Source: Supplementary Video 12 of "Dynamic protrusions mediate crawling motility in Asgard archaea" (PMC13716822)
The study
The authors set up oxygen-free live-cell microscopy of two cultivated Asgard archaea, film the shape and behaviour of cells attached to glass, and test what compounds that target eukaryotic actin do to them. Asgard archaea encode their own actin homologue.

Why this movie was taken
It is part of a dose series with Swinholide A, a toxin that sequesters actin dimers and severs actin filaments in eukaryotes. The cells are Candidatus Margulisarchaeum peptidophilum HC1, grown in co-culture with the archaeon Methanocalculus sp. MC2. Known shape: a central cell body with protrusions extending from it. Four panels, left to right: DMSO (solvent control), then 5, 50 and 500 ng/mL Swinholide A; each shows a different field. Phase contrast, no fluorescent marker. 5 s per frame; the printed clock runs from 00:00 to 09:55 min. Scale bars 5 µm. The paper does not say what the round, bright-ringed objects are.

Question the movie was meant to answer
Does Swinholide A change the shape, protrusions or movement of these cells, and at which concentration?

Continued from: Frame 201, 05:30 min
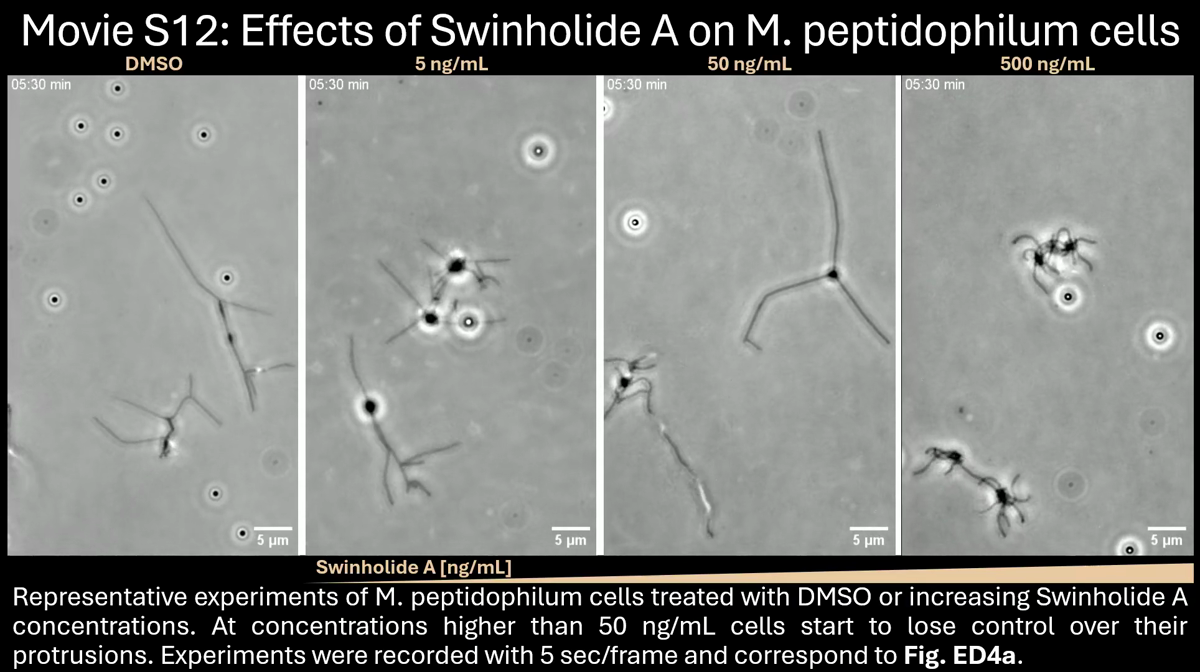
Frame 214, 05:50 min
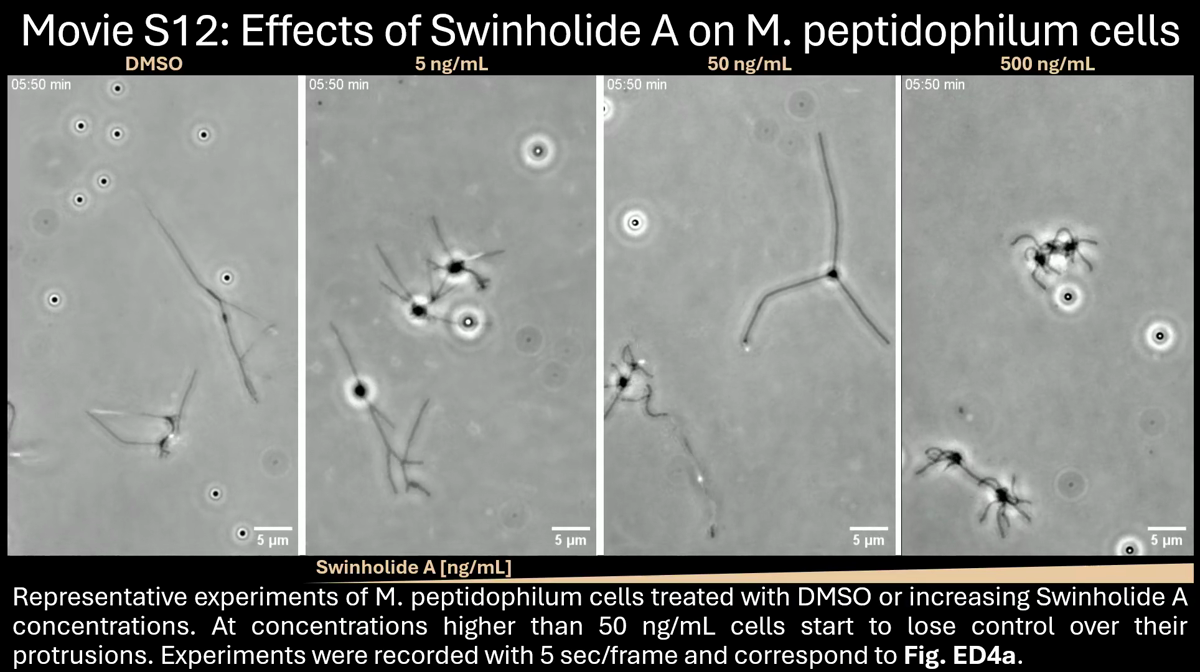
At 5 ng/mL, *M. peptidophilum* still coordinates its leading arm with its body. The lower cell's upper-left tip and body both advance roughly 2–3 µm, so the arm keeps its length. Growth at the tip matched by the body moving over the arm's base would do this, as could sliding of the whole front. The trailing branch point stays put while its right branch swings upward. The middle cell's body moves about 2 µm the same way, and its left arm lifts off, swings forward and settles by 05:50.

In DMSO, the upper cell's dense lower part moves about 3 µm toward its long arm while its lower-right arm lifts and swings up. The lower cell's left tips converge.

At 50 ng/mL, the neighbour's long arm darkens, then by 05:50 kinks sharply near the body and fades farther out, its tip nearly fixed; slack and unstable attachment still fit best. The three-armed cell loses its hooked tip. At 500 ng/mL, an arm briefly lifts, but none reaches outward.

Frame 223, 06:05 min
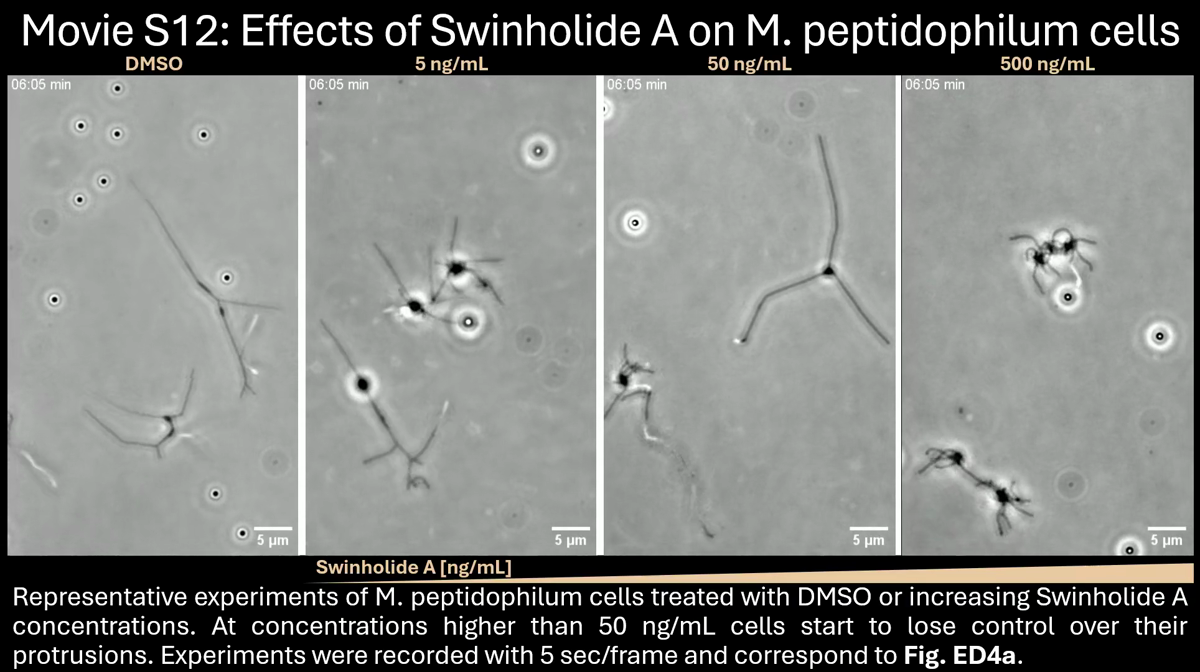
At 5 ng/mL, *M. peptidophilum* moves its arms independently while the body and other arms hold their place. The lower cell's trailing left arm points straight back until 05:55, then swings out sideways by 06:00 around a nearly fixed branch point, and by 06:05 its lowest tip curls and its right arm lifts at the end. Local release from the glass, with internal force or fluid drag turning the freed arm, would do this. The middle cell's left arm lifts and folds beneath the body, while the upper cell unfolds its bunched lower-right arm.

In DMSO, the lower cell's converged left tips separate by 06:00, so they were touching, not fused. The upper cell's right arm swings outward.

At 50 ng/mL, the neighbour's long arm straightens by 06:00, then kinks and fades by 06:05 with its tip nearly fixed, so straightness again does not last. The three-armed cell's left tip flips sideways and back, weakening my impression of a lasting loss of its hook. At 500 ng/mL, one upper arm lifts by 06:05, but the others only flex near the bodies.

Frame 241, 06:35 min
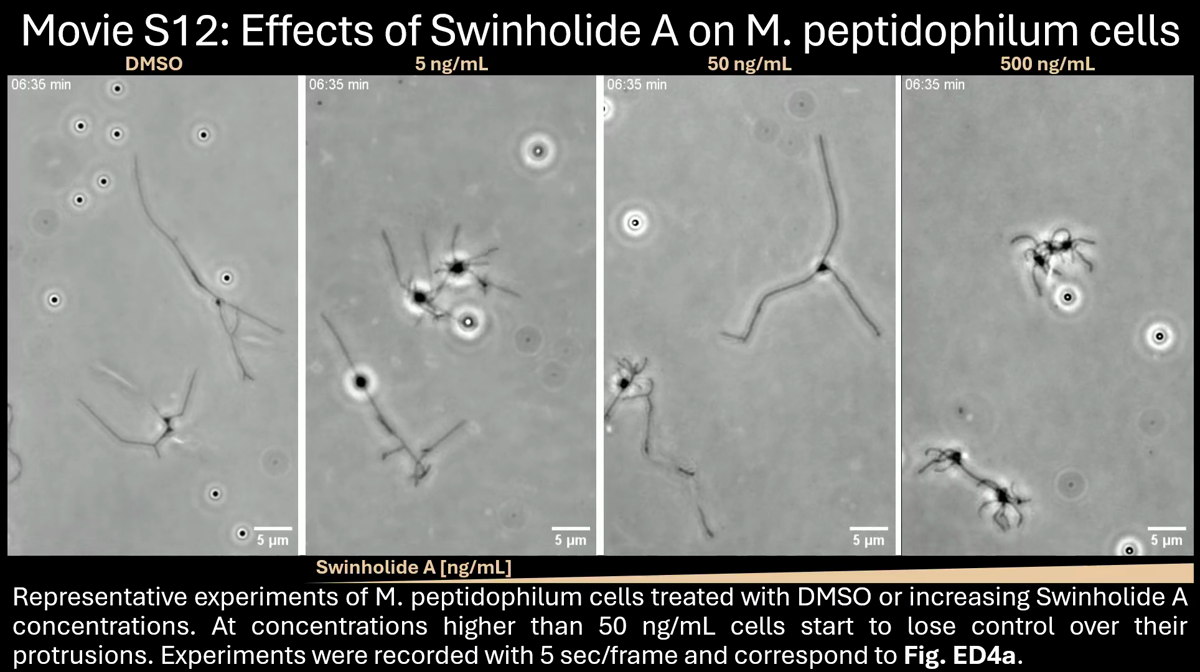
At 50 ng/mL, *M. peptidophilum* holds the neighbour cell's long arm at both ends but barely controls the stretch between. Bright, lifted stretches appear in the outer half at 06:10–06:15, the arm is mostly dark by 06:20, faint at 06:25, bright mid-arm at 06:30, then dark and stepped by 06:35, its tip nearly fixed. The bends do not repeat or travel steadily, so this looks more like a slack arm fluctuating than a directed stroke. The three-armed cell's body shifts about 1 µm, its left tip turns outward, and its lower-right tip draws inward by roughly 1–1.5 µm, so that arm is not rigidly anchored.

At 5 ng/mL, the lower cell's lifted right arm swings outward by 06:15 and stays straight while its body pauses, showing controlled re-placement.

In DMSO, the lower cell peels its upper-left arm off the glass and swings it up by 06:20. The upper cell's long arm takes a new, curved heading while its lower arm shortens.

At 500 ng/mL, most arms curl near the bodies, but a lifted arm of the upper pair swings out to the side at 06:20 and toward the round object at 06:30. Neither reach is laid down, so what fails is placement rather than movement.

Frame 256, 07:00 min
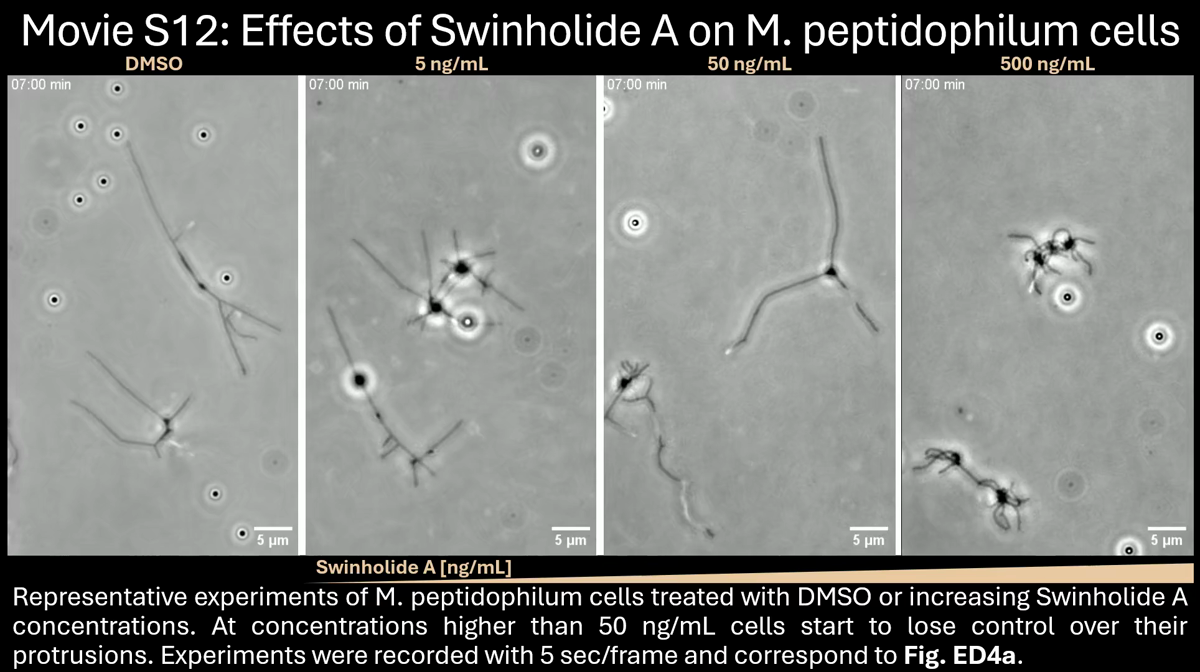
At 5 ng/mL, *M. peptidophilum* can reverse its body while keeping an arm in place. The middle cell's upper-left arm swings outward by 06:40; its tip then stays nearly fixed while the body moves roughly 2–3 µm back toward the round object, and the arm lengthens between them. Material probably feeds into the arm at its base, so arm lengthening need not mean growth at the tip. Traction by the opposite arms could pull the body back, but none is seen shortening clearly. The lower cell's side branches fan and fold while its body stays put.

In DMSO, the upper cell's long arm straightens and reaches about 2 µm farther as its body follows by about 3 µm. The lower cell lays its lifted upper-left arm back on the glass.

At 50 ng/mL, the three-armed cell's body shifts by over 1 µm, and its lower-right arm kinks by 06:55, then fades near its base, now resembling its neighbour, whose long arm still fluctuates with its tip nearly fixed. At 500 ng/mL, arms only flex near the bodies.

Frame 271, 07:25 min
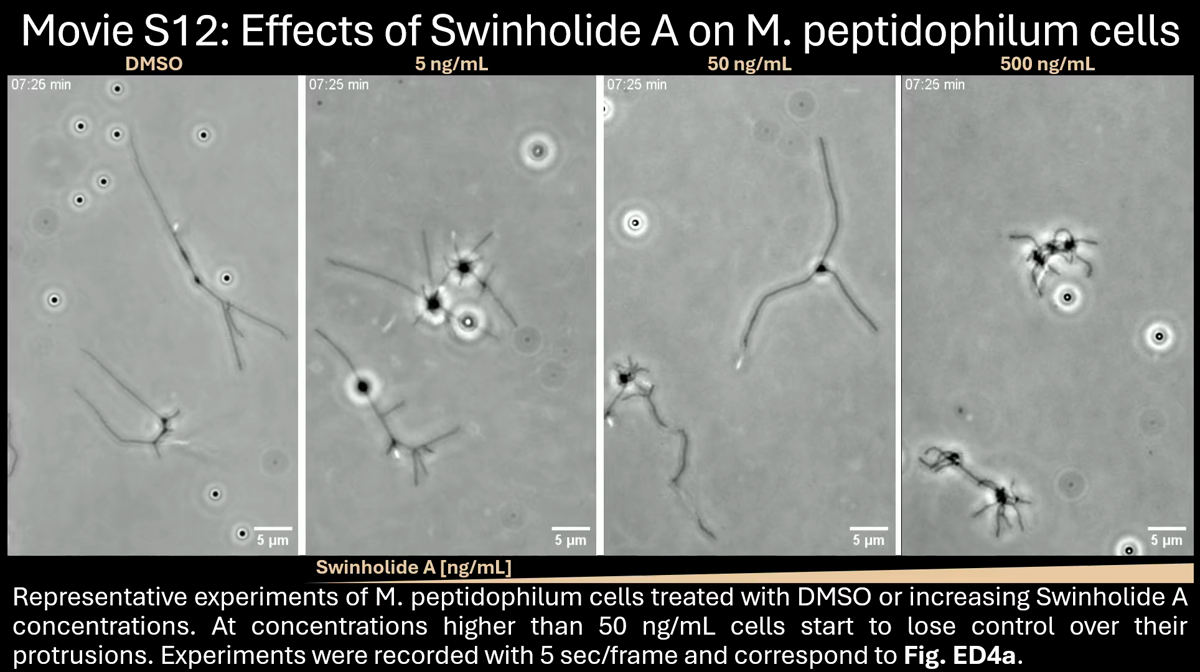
At 50 ng/mL, *M. peptidophilum* tightens a slack arm by moving its body. Between 07:05 and 07:10 the three-armed cell shifts about 1 µm away from its lower-right arm's tip, which stays nearly fixed, and the kinked arm becomes straight and evenly dark. Tension from the other arms could take up the slack without internal stiffening. Its resemblance to the neighbour, which I noted at 07:00, was therefore brief: the neighbour's outer arm lifts in long stretches until 07:20, then settles in steps.

At 5 ng/mL, a side branch of 2–3 µm appears within 5 s where a dense knot sat on the lower cell's trailing stalk. That is probably too fast for growth, so a short arm standing off the glass may have laid down. The stalk then shortens by roughly 2 µm as body and branch point approach each other, while the leading arms of this and the middle cell swing sideways.

In DMSO, the upper cell's dense part advances about 1 µm. At 500 ng/mL, one cell's short arms fan out without clear lengthening.

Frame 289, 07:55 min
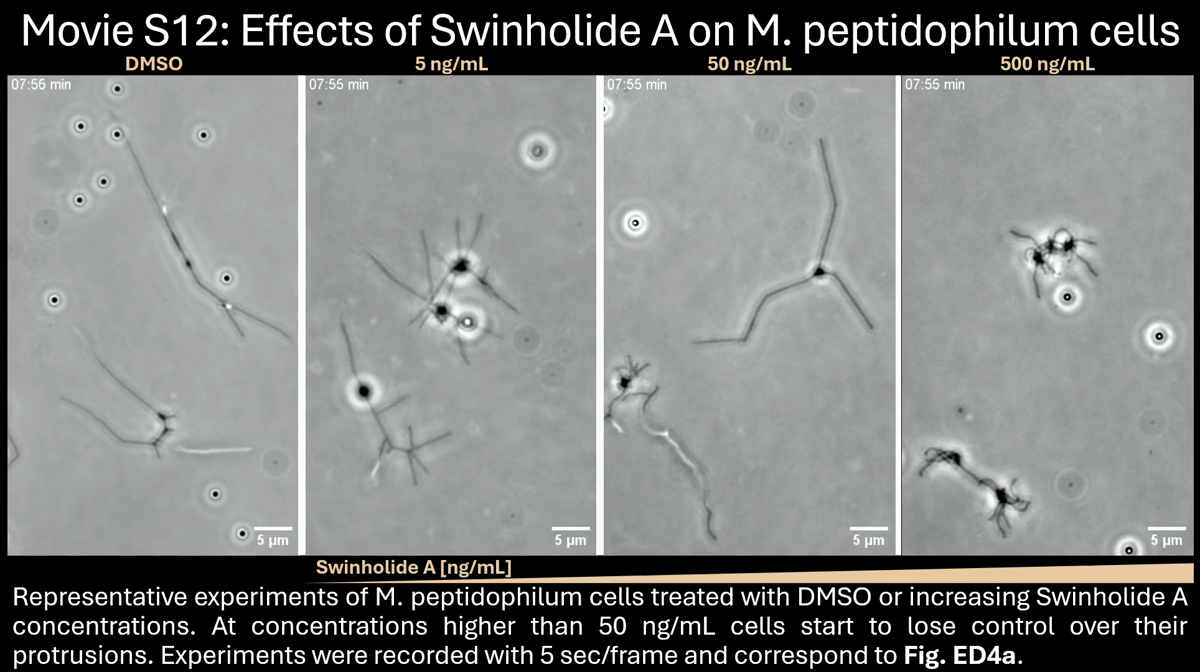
At 50 ng/mL, *M. peptidophilum* can still re-place a freed arm. The three-armed cell's lower-left arm, tip lifted at 07:25, swings its distal part outward by 07:40 and holds it flat on the glass, now at a sharp corner. Straight segments meeting at corners suggest local grip points or local weakness in an otherwise stiff arm. The added visible length, roughly 3 µm, may include tip that had stood off the glass. Its neighbour still shows the opposite: long stretches of its arm stay lifted and keep changing shape, tip nearly fixed.

At 5 ng/mL, the middle body slips about 1.5 µm toward the round object by 07:40 and its left arm then draws in and curves, while the upper cell lays a lifted arm down.

In DMSO, the upper cell's long arm reaches about 3–4 µm farther and its dense part follows by nearly 3 µm, while a rear arm curls, lifts and ends shorter. The lower cell's roughly 10 µm lifted arm swings into view.

At 500 ng/mL, the fanned arms fold into curled bundles, so fanning did not become outreach.

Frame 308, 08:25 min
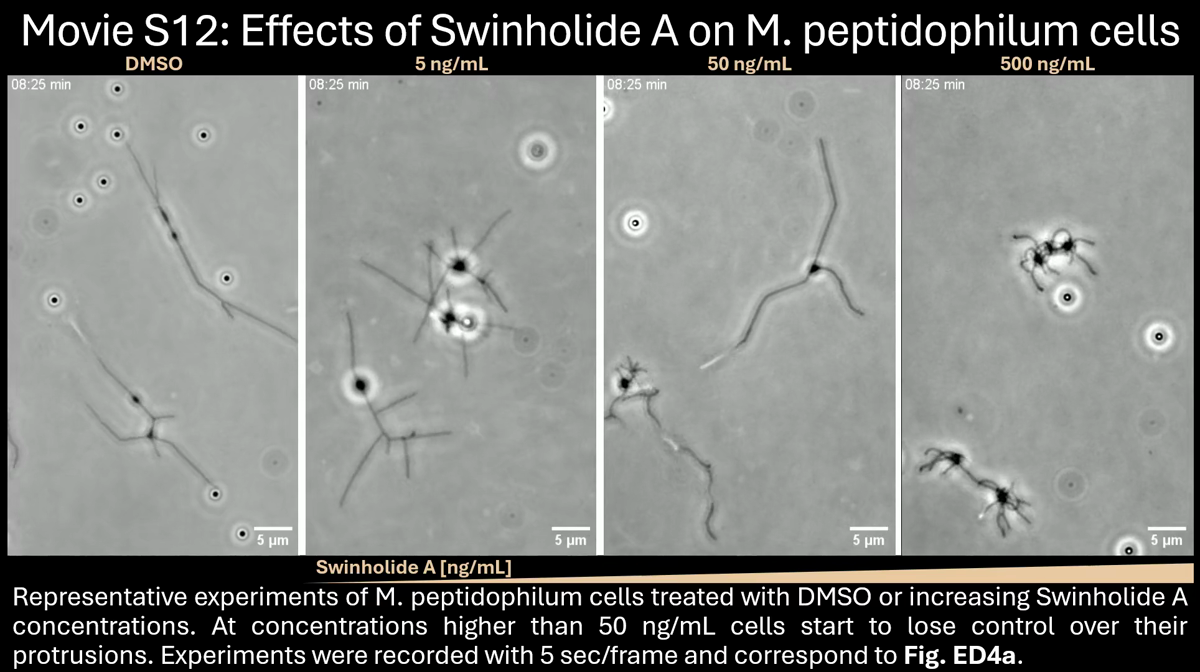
In DMSO and at 5 ng/mL, *M. peptidophilum* can turn a lifted arm into a placed one. The DMSO lower cell swings its bright arm downward, and by 08:15 it lies dark along the glass, its tip at a small round object. At 5 ng/mL, the lower cell's lifted rear arm swings outward and settles, straight and roughly 10 µm long, by 08:25. Some of its apparent lengthening of several micrometres is probably hidden length laid flat. Stiff arms that re-adhere would do this.

At 50 ng/mL, placement does not last, so my claim that the three-armed cell re-placed its freed arm was premature. From 08:00 its outer part lifts and swings down, back near 08:20, then down again, while the lower-right arm buckles, its tip about 2 µm inward. Weak support or poor grip would fit.

In DMSO, dense contents also advance 3–4 µm toward the upper-left arms of both cells, while the upper cell's rear side branch folds to a stub. At 500 ng/mL, short arms fan without reaching farther.

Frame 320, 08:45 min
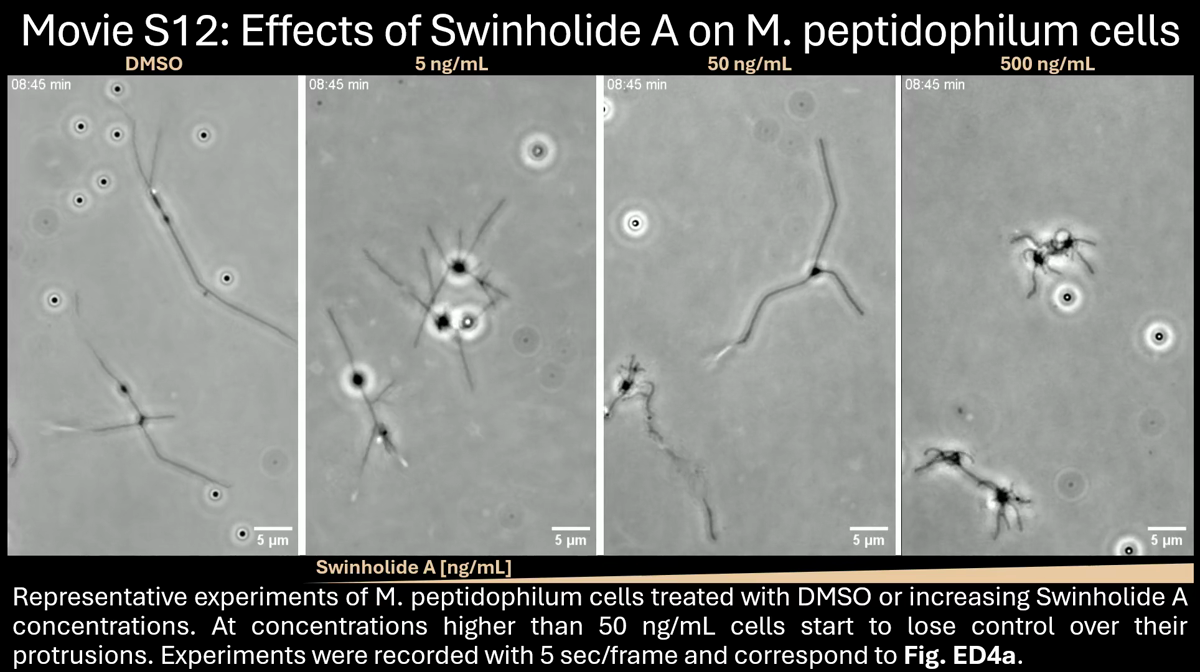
At both DMSO and 5 ng/mL, *M. peptidophilum* keeps releasing arms it has only just placed. At 5 ng/mL, the lower cell's long rear arm holds until about 08:30, then its end curves and lifts. Its right arm curls toward the branch point, and by 08:45 the trailing arms are gathered around a dense knot while the body barely moves. Loss of grip and folding, perhaps with some retraction, would explain this. My contrast at 08:25 was therefore too sharp: placement at 5 ng/mL can be brief too.

In DMSO, release accompanies travel. The upper cell's front arm reaches several micrometres farther, possibly including hidden length, and its dense parts follow by 2–3 µm. A second arm at the same front junction, lifted earlier, lies beside it by 08:35. The lower cell's contents advance about 2 µm as its rear tip leaves the round object and a lifted left arm swings outward.

At 50 ng/mL, the three-armed cell's buckled arm straightens, but its lower-left tip keeps flipping. Its neighbour's arm lifts along its middle, then fades, its tip nearly fixed. At 500 ng/mL, arms only flex, so the missing function there still looks like lasting outreach rather than motion.

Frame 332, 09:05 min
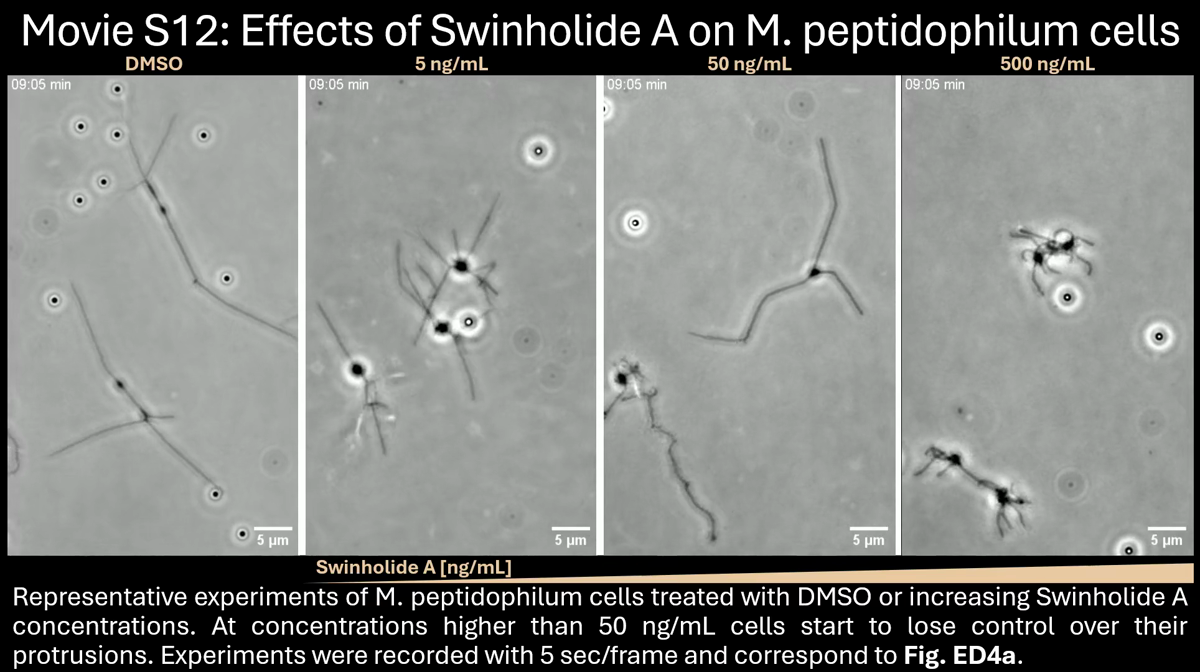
At 50 ng/mL, *M. peptidophilum* swings a freed arm end about a fixed corner without bending the rest. The three-armed cell's lower-left tip swings outward by 08:50, back by 08:55, then lies dark along the glass, and by 09:05 points sideways, while its body and other arms hold still. The tip segment stays fairly straight, so it seems stiff enough to pivot, either at a weak point in the arm or where its last grip ends. Earlier placements here failed, so this one may be brief. Its neighbour's arm settles, lifts in bright stretches at 09:00, and settles again, tip nearly fixed.

In DMSO, the lower cell lays its lifted left arm flat by 08:55 and its kinked right arm straightens by 08:50. The upper cell spreads arms to either side of its leading arm from the junction just ahead of its dense parts, so it samples several headings at its front.

At 5 ng/mL, the lower cell's gathered rear arms lift and reopen, leaving one straight arm, as the body advances about 1 µm. The middle cell's left arm swings upright within 5 s, too fast for regrowth.

At 500 ng/mL, arms only flex near the bodies.

